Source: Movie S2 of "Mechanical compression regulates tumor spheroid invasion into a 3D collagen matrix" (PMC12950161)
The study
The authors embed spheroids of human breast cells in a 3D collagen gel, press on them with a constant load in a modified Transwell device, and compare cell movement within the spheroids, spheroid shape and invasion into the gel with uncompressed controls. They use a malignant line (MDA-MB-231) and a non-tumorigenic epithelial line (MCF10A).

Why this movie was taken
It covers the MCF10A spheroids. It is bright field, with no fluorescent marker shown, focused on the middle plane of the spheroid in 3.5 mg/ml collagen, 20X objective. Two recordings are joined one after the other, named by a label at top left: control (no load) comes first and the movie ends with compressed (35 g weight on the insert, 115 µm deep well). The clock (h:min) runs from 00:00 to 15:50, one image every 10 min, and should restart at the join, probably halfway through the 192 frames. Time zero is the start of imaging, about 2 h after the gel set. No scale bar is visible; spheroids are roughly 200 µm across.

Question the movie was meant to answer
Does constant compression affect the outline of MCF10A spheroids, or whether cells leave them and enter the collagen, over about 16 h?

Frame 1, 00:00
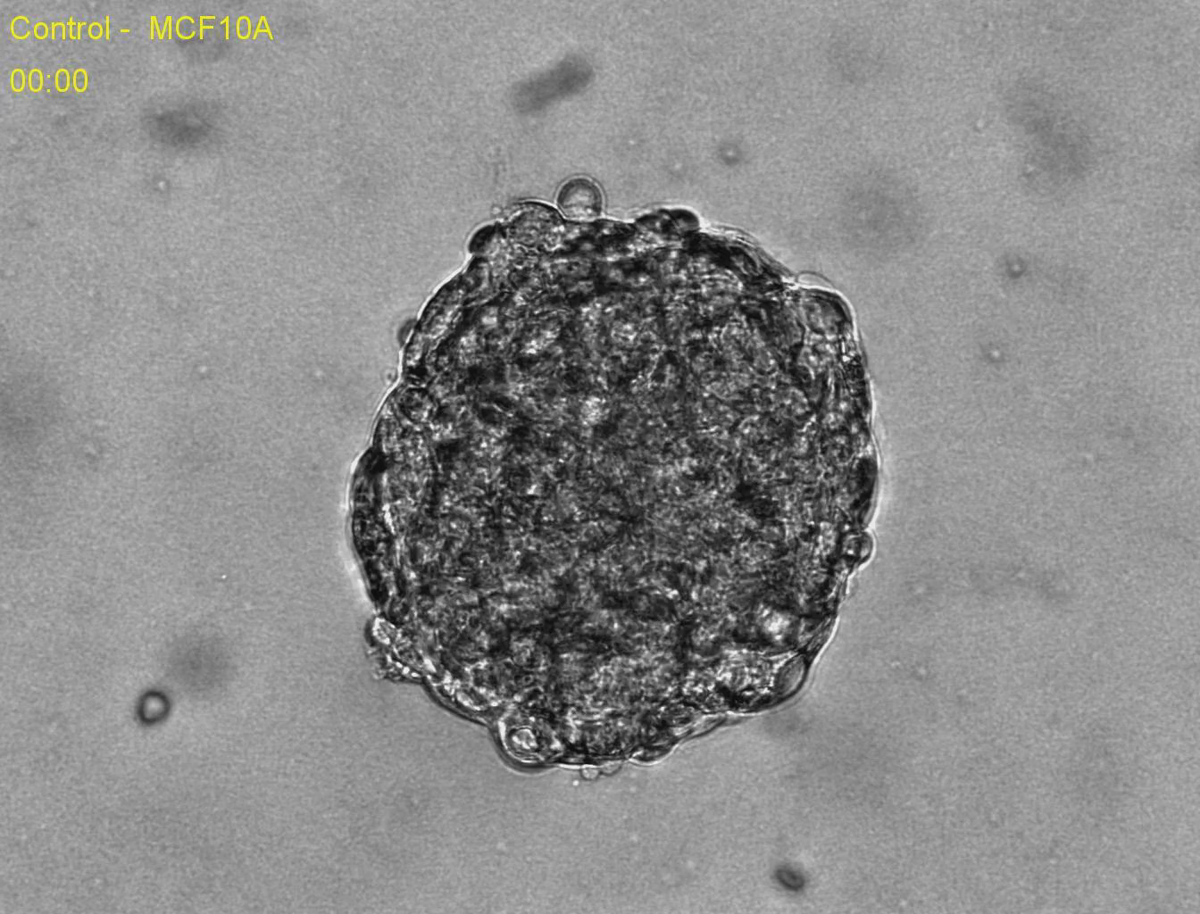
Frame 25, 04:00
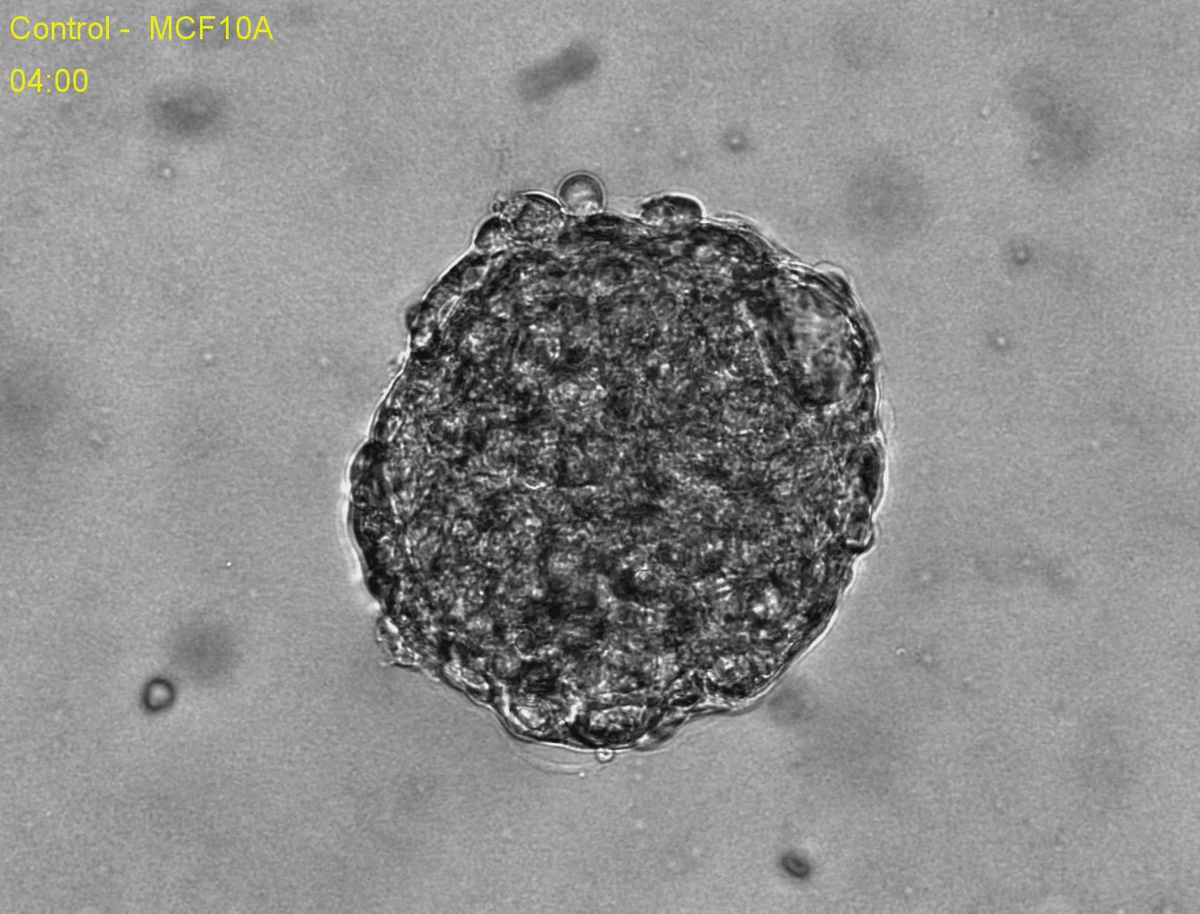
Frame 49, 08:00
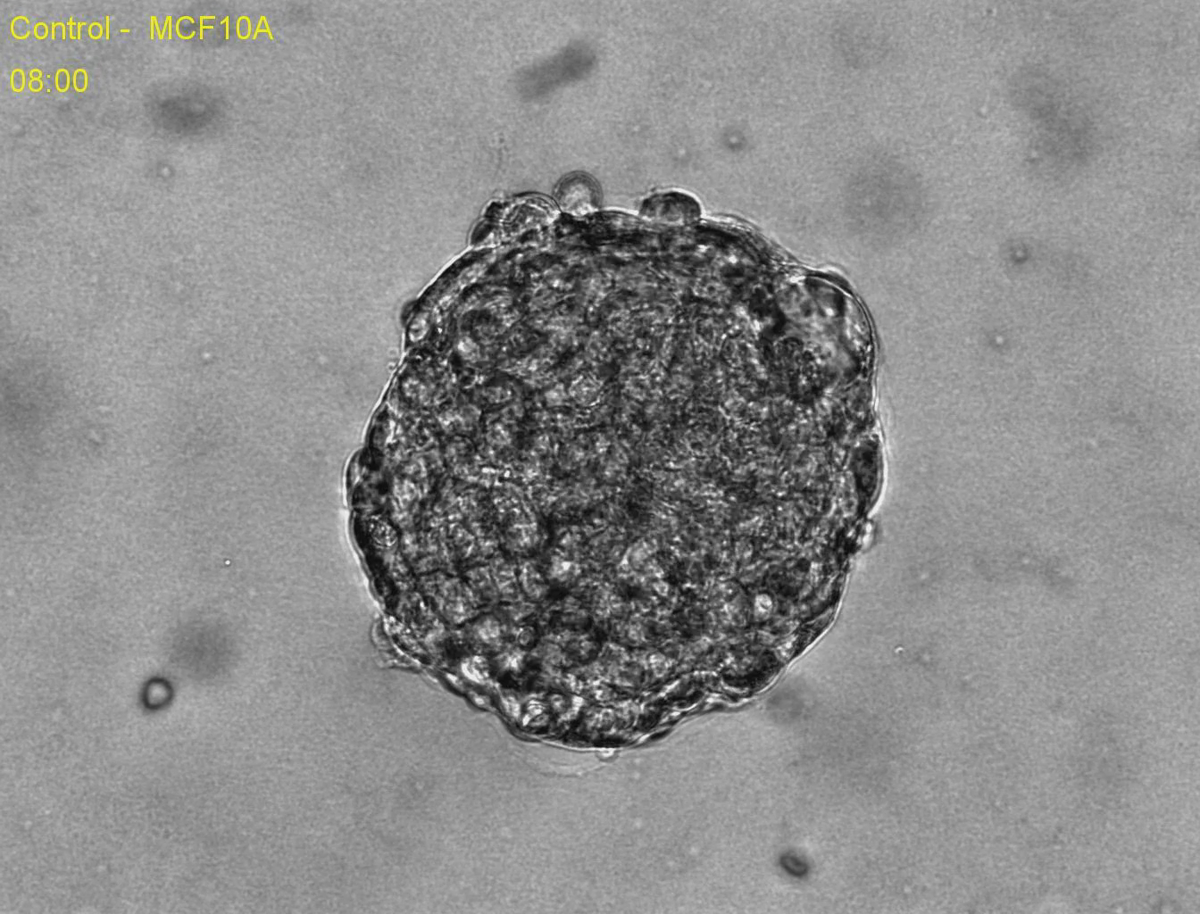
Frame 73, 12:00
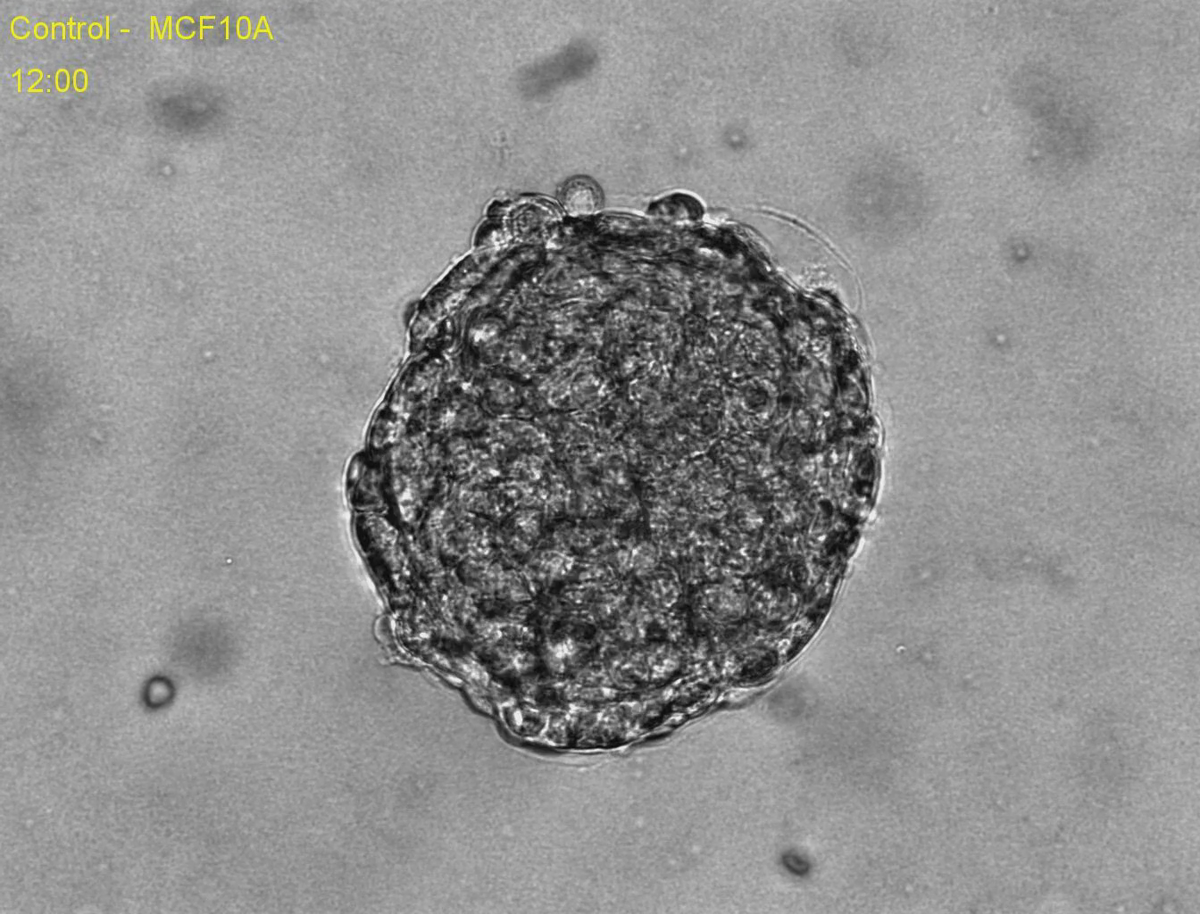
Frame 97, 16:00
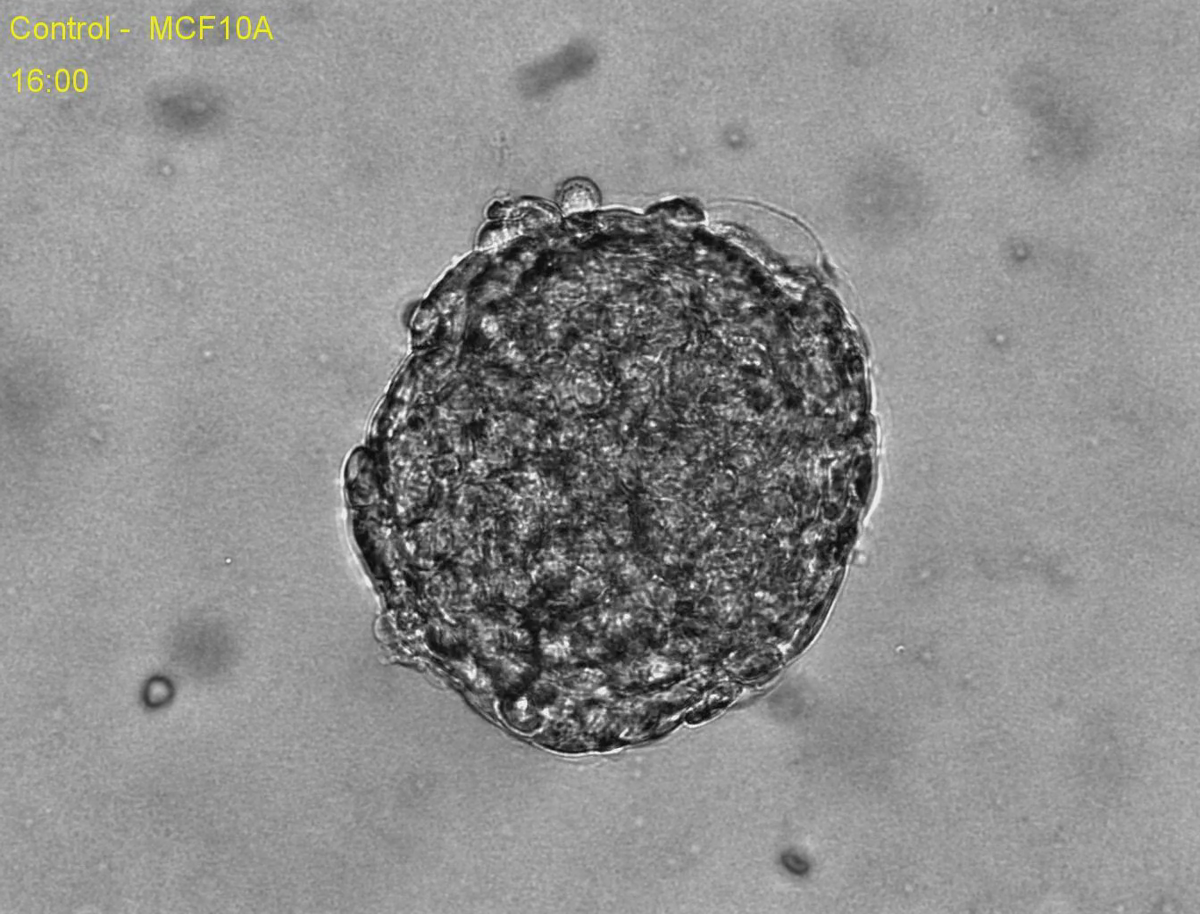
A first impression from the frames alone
Rim pocket swells for hours, then empties outward within one 10-min interval without load. Seen: an oval of roughly 30 by 45 µm appears under the rim by about 01:20, enlarges, becomes ragged from about 06:00, and is gone between 09:30 and 09:40. In that step the cell margin sinks 7-10 µm while a thin arc appears 8-9 µm outside the old margin. Inference: opposite movements of cells and outer layer are hard to explain by defocus or slow cell infilling. They fit fluid passing from inside the cell shell to a space beneath an outer layer, which makes this a basal-side rupture rather than a stable lumen. Established: MCF10A lumens usually take days to weeks, so a cycle within 10 h of embedding would be unusually early.

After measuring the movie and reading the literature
Fluid pocket in breast spheroid bursts outward once
In one unloaded ball of human breast cells, a clear pocket under the surface persists for about eight hours and then vanishes within ten minutes, while the cells sink inward, a stretched neighbouring cell relaxes, and a thin-walled blister rises outside and nudges the surrounding gel.

No dye, 3D volume or outer-layer marker exists for this event, so fluid transfer cannot be proven, and the one repeat test available came out against generality: neither of two compressed pocket collapses tested pushed the gel outward. What follows rests on one event in one unloaded MCF10A spheroid.

Under its upper right flank a translucent pocket appears within the first hour or so, persists about eight hours and disappears between 09:30 and 09:40. It measures about 780 µm² in the imaged plane just before. In that interval the cell margin sinks about 6-8 µm and a thin arc appears 3-10 µm outside the old margin, over a clear gap of about 510 µm². A small cap lifts one frame earlier. Stage shift is negligible and remote tissue unchanged, so the observation is real.

Two further measurements bear on meaning. About 14 µm beyond the arc the gel steps outward by 0.15-0.23 µm at 60-65° and inward by about 0.16 µm at 30-35°, exactly then; at 16 other sampled times no angle exceeds 0.09 µm. And Movie S5 is the fluorescence channel of this spheroid. A labelled cell beside the pocket is stretched into a thin crescent; the spread of green signal widens from 6 to 12 µm during the pocket's life, falls abruptly at the collapse frame, and returns to about 7 µm over the next two hours. The cell survives. This fits a distended space outside that cell, though an unlabelled dying neighbour is not excluded.

I favour an eccentric fluid lumen that failed on its gel-facing side and emptied beneath an outer layer. Several results urge restraint. A similar arc grew slowly at the bottom of the same spheroid with no visible pocket. The blister is offset from the pocket. Of three compressed pockets followed, one opened a gap outside the cells and two left no obvious blister. No pocket was seen in sampled MDA-MB-231 frames.

The lumen is not demonstrably early, because spheroids were harvested on day 5; cholera toxin in the medium is a possible, untested driver of secretion.

The paper's four figures, text passages and supplement do not report this. Lumen collapse with dye loss and wall-cell shape change is documented in ovarian cancer spheroids. What remains as new is possible trapping under an outer layer with gel displacement in MCF10A: a new case of a known kind. Fast 3D imaging with dextran would settle it.

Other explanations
1. A single unlabelled cell swells and lyses or blisters, about 0.15. For: arc resembles a giant bleb. Against: arc spans several cells; the labelled wall cell survives. Not excluded, as the pocket has no marker.
2. Pocket leaves the focal plane, below 0.05. Against: remote tissue unchanged, opposite time-locked gel steps, GFP relaxation.
3. Shell contraction or cells filling the space, arc being an imprint in collagen, about 0.1. For: margin retracts, gel at 30-35° moves inward. Against: arc lies outside the old margin; gel at 60-65° moves outward.
4. Coincident inward leak plus separate blister, about 0.1. For: slow blister elsewhere, offset site, no blister at two compressed collapses. Against: same 10-min interval, adjacent site.
5. Stage, registration or splice artefact, below 0.02.

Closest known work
Nearest: PMC12590526 (opened), ovarian cancer OVCAR-3 blastuloids: hours-scale lumen collapse and recovery, loss of luminal fluorescein on collapse, wall cells squamous when expanded and columnar when collapsed. Same: lumen collapse with outward fluid loss and wall-cell relaxation. Left as new: a non-tumorigenic MCF10A spheroid in collagen, an eccentric pocket, a lasting blister under an outer layer and a small gel displacement, in one event.
PMC8358442 (opened): dynamic ovarian spheroid lumens; collagenase IV depletes the lumen. No blister in passages read.
PMC4684506 (opened): MCF10A acini, basement membrane as permeability and mechanical shell; lumen emptying not reported in passages read.
PMC12238380 (opening only): lumen nucleation and fusion with hydrostatic pressure.
PMC10350096 (opening only): preprint of the source.

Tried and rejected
Automatic segmentation too noisy for area bookkeeping. Window displacement inside the spheroid at the event has low correlation and is not interpreted. Stage jump, refocus and duplication rejected. Gel-step repeat in the compressed half: no opposite step at upper-left or right flank. One jitter-correlation run returned nothing and was repeated smaller. "Unusually early lumen" rejected (spheroids 5 days old). Emptying specific to unloaded spheroids rejected. Searches 26-29, 31, 32, 38 found no MCF10A lumen discharge with a blister; they cover titles and abstracts only.

